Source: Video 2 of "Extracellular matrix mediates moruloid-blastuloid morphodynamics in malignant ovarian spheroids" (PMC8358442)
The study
The authors grow human ovarian cancer cells in suspension on non-adhesive dishes, where they form multicellular spheroids, and compare spheroids after short (1-2 days) and longer (about 1 week) culture.

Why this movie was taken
It is one of a pair of confocal time lapses, one per culture stage. From its caption and number this should be the later stage (about 1 week, called "blastuloid" by the authors); the frames carry no label, so the stage cannot be checked from the image. The spheroid was made from a mixture of OVCAR3 cells expressing GFP (green) and OVCAR3 cells expressing RFP (red), so neighbouring cells can be told apart. No nuclear or membrane marker is described. It was set on a bed of 4% noble agar in defined medium. Single panel. The methods give one image every 15 min for 6 h, but the file has 39 frames, so its exact timing is uncertain. No clock or scale bar is visible.

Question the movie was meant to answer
How do the positions of the green and red cells relative to one another behave over time within the spheroid?

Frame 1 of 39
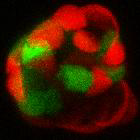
The spheroid is a small cluster of OVCAR3 carcinoma cells that, with no surface to grip, hold on to one another. OVCAR3 cells are epithelial-like, and in such cells cadherin junctions coupled to cortical actin normally provide cohesion; neither is labelled here. Because GFP and RFP mark separate starting populations of the same line, each cell serves as a position tag. The experiment asks whether neighbours stay put, as in a jammed or junction-locked epithelium, or slide past one another as in a fluid aggregate.

At the start, the two populations are intermixed: GFP cells sit wedged between RFP cells, with no sign of sorting. Many cells are plump and pressed flat against neighbours, and the outer contour is mostly smooth but lobed, which suggests a cohesive surface under tension. Two lobes differ: thin, curved RFP-positive layers arch over dim spaces, probably stretched cells enclosing fluid. The dim regions could instead hold weakly expressing or out-of-plane cells, and without a membrane marker a lumen cannot be confirmed. Where both reporters overlap at the edges of the brightest GFP cell, cells probably overlap in depth rather than fuse. One frame cannot show motility; these contacts are the baseline for judging rearrangement.

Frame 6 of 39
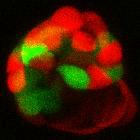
The smaller RFP-walled lobe shrinks while most of the spheroid keeps its neighbours, so shape changes faster than cell order. Its thin arch draws inward steadily over these frames, the dim space beneath narrows, and the wall looks thicker. That would fit a stretched layer recoiling as enclosed fluid leaks out or is resorbed, or cortical actomyosin contracting; a shift of the lobe through the focal plane could look similar. The larger lobe stays open, and the whole profile loses only about 6% of its area, so the loss is mostly local.

At the shrinking lobe's base, the recoiling RFP wall comes to lie over a GFP strip that holds its place, leaving that strip's outer end exposed as a GFP patch at the surface. On the opposite flank, the lower end of the elongated RFP strip also draws up and rounds, baring more of the dim GFP cell below, so tension is easing there too. The central GFP cell becomes narrower and more pointed yet keeps its RFP partner. So far cells deform and slide over one another within largely conserved contacts, without sorting or wide mixing.

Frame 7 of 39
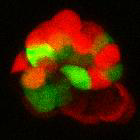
The spheroid contracts abruptly within one frame interval, after several frames of slow, local change. Its profile loses about 17% of its area: the large RFP-walled lobe draws in and its dim space flattens, the remnant of the smaller lobe closes, and cells on the opposite flank shift inward. Total GFP and RFP signal stays almost unchanged and the cluster turns by only about a degree in the plane, so this looks like real compaction rather than a focal shift. OVCAR3 blastuloids in other work collapse just as sharply and lose a fluorescent dye from the lumen as they do (PMC12590526), so fluid escape with recoil of the stretched wall is likely here; a burst of actomyosin contraction could drive or add to it.

Stretched GFP cells recoil too: a thin GFP layer along the flank beside the brightest GFP cell gathers into a rounded profile overlapping RFP cells. The elongated RFP strip resolves into a rounded cell tucked beneath the brightest GFP cell and a wedge left jutting outward, which could be a cell being squeezed out, though its straight lower edge may come from movement during the scan. The central GFP cell keeps its RFP partner, so contraction packs and deforms cells with little clear neighbour exchange.

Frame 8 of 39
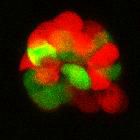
The spheroid finishes collapsing its large lobe: the thin RFP-positive arch and the dim space beneath it are gone, replaced by two compact, rounded RFP-positive masses on the same side. The profile has now lost about 31% of its area in two frame intervals while total GFP and RFP signal is nearly conserved, so cells have packed together rather than left the plane. This supports a wall of stretched cells that recoil and thicken once fluid pressure drops, probably with cortical actomyosin pulling them in. The same switch from flattened to columnar wall cells is described when OVCAR3 blastuloid lumens collapse (PMC12590526), but no marker here shows fluid escaping.

On the opposite flank, the rounded RFP-positive cell slides inward over the dimmer GFP cell, or cells, that it had been overlapping, and so uncovers GFP surface already there. This is the clearest local change in position so far, although tilting of the cluster could contribute. The wedge draws back toward the body, which weakens my suggestion that it was being squeezed out.

The central GFP cell keeps its RFP partner, and the RFP–GFP–RFP order beside them persists, so compaction rearranges cells locally without general mixing.

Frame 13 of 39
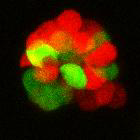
The spheroid settles after its collapse: cells adjust shape while almost every neighbour relation holds. The lost lobe does not reopen and the profile's area holds steady from frame 9, so any enclosed fluid has not visibly been replaced. OVCAR3 blastuloids in other work do re-expand after a sharp collapse, over hours, probably as fluid enters again (PMC12590526); here that is either absent or too slow to see yet.

Where the lobe was, the outer RFP-positive mass resolves early into a brighter profile nearer the body and a dimmer one outside it, an arrangement that then persists. This is probably two cells of the former wall packing over each other, though the brighter part may simply be where cells overlap in depth.

The central GFP cell grows plumper while remaining against its RFP partner, and the small GFP cell on that flank rounds up within the same RFP–GFP–RFP order. Both changes fit the cells relaxing as stretch eases, although tilt could widen their profiles. The opposite wedge stays attached, giving no sign of extrusion.

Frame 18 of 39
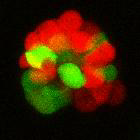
The spheroid holds its neighbour map while its cells round up individually. The GFP cell at the centre changes from a pointed lens to a smoother oval yet stays beside its RFP partner, and the small GFP cell on that flank keeps its place between RFP cells. Next to the brightest GFP cell, the RFP-positive surface, smooth until the last frame, now shows a notch between two bulging cells. Rounding like this fits cortical tension gaining on adhesion, or stretch easing after the collapse. A slight tilt or focal shift could also reveal such clefts, and one frame cannot show that this one will last.

In the former lobe, the RFP-positive cells remain packed together. From about frame 15 the inner dim one becomes rounder and shows a faint rim around a slightly darker patch, which could be a vacuole, a thin cell curving over a neighbour, or a trace of enclosed space; nothing reopens at the scale of the lost lobe. The RFP-positive mass beneath the brightest GFP cell shows more GFP overlap on its outer half, probably the dim GFP cell lying over or under it rather than an exchange of neighbours. Cells therefore remain deformable within mostly stable contacts.

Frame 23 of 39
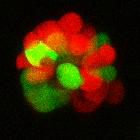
The spheroid keeps its neighbour map while its surface cells round up one by one, making the contour more knobbly. The notch beside the brightest GFP cell persists and the RFP wedge on that flank juts further out as a blunter knob, so that cleft was not a one-frame effect. On the opposite flank, the GFP strip wedged between RFP cells broadens into a rounded bulge, and the central GFP cell becomes plumper while staying against its RFP partner.

Each cell's cortical tension probably now shapes its free surface more, with adhesion still holding its sides; a slow tilt could also bring wider profiles into the plane. The bulging cells stay attached, so extrusion is not evident.

In the former lobe, the brighter RFP cell comes to cover more of the inner dim one, probably a small slide in depth. The inner cell's rim grows clearer, enclosing a patch about a quarter dimmer by frames 22–23. That could be a vacuole or a small fluid space, but an out-of-plane cell interior would look alike, and the lobe itself does not re-expand. GFP and RFP cells neither sort nor mix further.

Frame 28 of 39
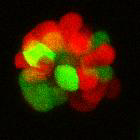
The spheroid keeps its cells in the same order, but rounding is no longer the general trend. The central GFP cell changes from a smooth oval to an angular shape: the side against its RFP partner straightens, and a corner forms at that side's outer end from about frame 27. Continued adhesion, with the two cells pressing or pulling on each other, would flatten their shared contact in this way. The small GFP cell in the RFP–GFP–RFP series also loses its rounded outline and draws in slightly, whereas the GFP cell beyond that series goes on rounding. My earlier idea that cortical tension was progressively rounding the cells therefore needs limiting to some of them.

In the former lobe, the outermost dim RFP cell moves inward and loses nearly a fifth of its signal while RFP cells elsewhere barely dim, so it is probably leaving the plane rather than losing reporter. Most cells, including the wedge and the brightest GFP cell on the far flank, shift the same way, while the RFP cell at one pole stays put; slight turning or tilting of a cohesive cluster may explain much of this. The wedge stays attached, and neither sorting nor refilling of the lobe is evident.

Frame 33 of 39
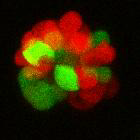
The spheroid keeps its neighbour map, and the changes are in how each cell fits against the next. The central GFP cell becomes leaf-shaped, with a sharper outer corner, as its border with the RFP partner slants. The partner stays pressed along that border, so the two cells probably push or slide slightly along a contact that adhesion maintains.

Beyond the brightest GFP cell, the RFP-positive surface creases again between the same two cells from about frame 31, and the GFP cell's upper edge smooths into a dome. Local cortical tension could deepen such a cleft, though slight tilt could also expose it.

In the former lobe, the inner dim RFP profile keeps its curved rim around a darker patch, but the contrast falls by frame 33 as the brighter RFP cell covers more of it. A growing fluid space should become larger and clearer, so this gives no support for refilling. GFP and RFP cells still neither sort nor mix further.

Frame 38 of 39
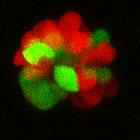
The spheroid has settled into a nearly static arrangement: the central GFP cell, its RFP partner and the RFP-GFP-RFP series beside them all keep their places, and no cell visibly changes neighbours. Small changes continue at free surfaces. The GFP cell wedged between RFP cells on the outer flank ends with a more domed cap, probably because cortical tension rounds its exposed face while adhesion holds its sides, though slight tilt could contribute.

In the former lobe, the rim and darker patch become hard to make out as the inner RFP profile dims, so no fluid space is growing there. RFP cells throughout the cluster have also lost some signal since the collapse while GFP has not, so reporter bleaching adds to the dimming, along with possible drift out of focus.

Across the movie, the abrupt collapse changed the spheroid's shape far more than its cell order. This fits cells that can deform and slip locally but are held by lasting contacts or crowding. One optical plane cannot exclude exchanges deeper in the cluster, and nothing here measures the junctions themselves.

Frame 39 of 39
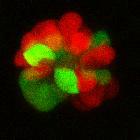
The spheroid ends with its neighbour map intact. Most cells step slightly in the same direction, but similar small steps came at frames 31 and 35 and partly reversed in the next frame, so this probably comes from stage or focus position rather than cell movement. The central GFP cell keeps its RFP partner, and the RFP-GFP-RFP series beside them keeps its order.

The brightest GFP cell keeps the crescent-like profile it has had over the last several frames, curving around the RFP cell beneath it. That fits a soft cell moulded to its neighbour across a retained contact. In the former lobe, the RFP cells stay packed and no dim space reopens, so the collapse shows no recovery by the end of the recording.

For the question asked, GFP and RFP cells deform and slip locally but neither sort nor mix broadly in this plane. Lasting adhesion or crowding could each explain that, and this movie cannot distinguish them.

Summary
The OVCAR3 spheroid behaves as a soft but cohesive cluster. Its cells change shape and shift locally, and most visible neighbours stay together. At frame 1, GFP and RFP cells are intermixed, and thin RFP-positive walls arch over two dim, possibly fluid-filled spaces. The smaller lobe shrinks gradually through frame 6. From frame 6 to frame 8 the cluster collapses, losing about 31% of its area in this plane, and the larger lobe becomes compact RFP-positive masses. Total GFP and RFP signal is nearly conserved and in-plane rotation is about a degree, so this is compaction rather than a focal shift. Loss of fluid pressure with wall recoil, actomyosin contraction, or both could drive it.

From frames 8 to 23 many surface cells round up, probably as cortical tension shapes their free faces while adhesion holds their sides. From about frame 27 the central GFP cell becomes angular against its RFP partner, the remaining changes are small, and no lobe reopens. Frame timing is uncertain: at 15 min spacing 39 frames would span about 9.5 h, not 6 h, so I give times as frame numbers.

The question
Within the imaged plane, GFP and RFP cells largely keep their relative positions: they neither sort by reporter nor mix broadly. The movie answers this partly. Frames 8, 18, 33 and 39 show it best: the central GFP cell stays beside its RFP partner, and the RFP–GFP–RFP series on that flank keeps its order. The clearest local shift comes with the collapse (frames 6–8), when an RFP cell slides inward over a dim GFP cell and uncovers its surface; smaller slides follow in the former lobe. One plane, without nuclei or membranes, cannot exclude exchanges in depth, and the culture stage cannot be confirmed from the images.

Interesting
1. The large lobe is lost within two frame intervals (frames 6–8) and does not recover in the 31 frames left. I am confident of the shape change, unsure of the cause. OVCAR3 blastuloids elsewhere collapse sharply, lose lumenal dye and re-expand over hours (PMC12590526), and in the paper's own Video 4 collapse within about two frames is followed by refilling over tens of frames. The missing recovery could therefore mean a recording too short, or walls that no longer seal or pump. Longer imaging with a membrane marker and extracellular dextran would test this; blebbistatin would test contraction.

2. Surface cells become rounder after the collapse (compare frames 8, 18 and 23), which could mean released stretch or weakened adhesion relative to cortical tension. The central GFP cell's length-to-width ratio falls from about 1.7 to 1.3, then rises slightly. I am moderately sure of the rounding, though tilt may exaggerate it. E-cadherin and myosin reporters, with laser cuts at the contacts, could separate these.

3. Rounded profiles on either side of the brightest GFP cell carry both reporters from the collapse to frame 39. Overlap in depth is likeliest, because the GFP and RFP outlines there differ. Bleed-through is unlikely, since RFP-only cells show almost no GFP signal; fusion or uptake of a neighbour's material cannot be excluded. Z-stacks with nuclear labels, and sorting dissociated cells for double positives, would test this.

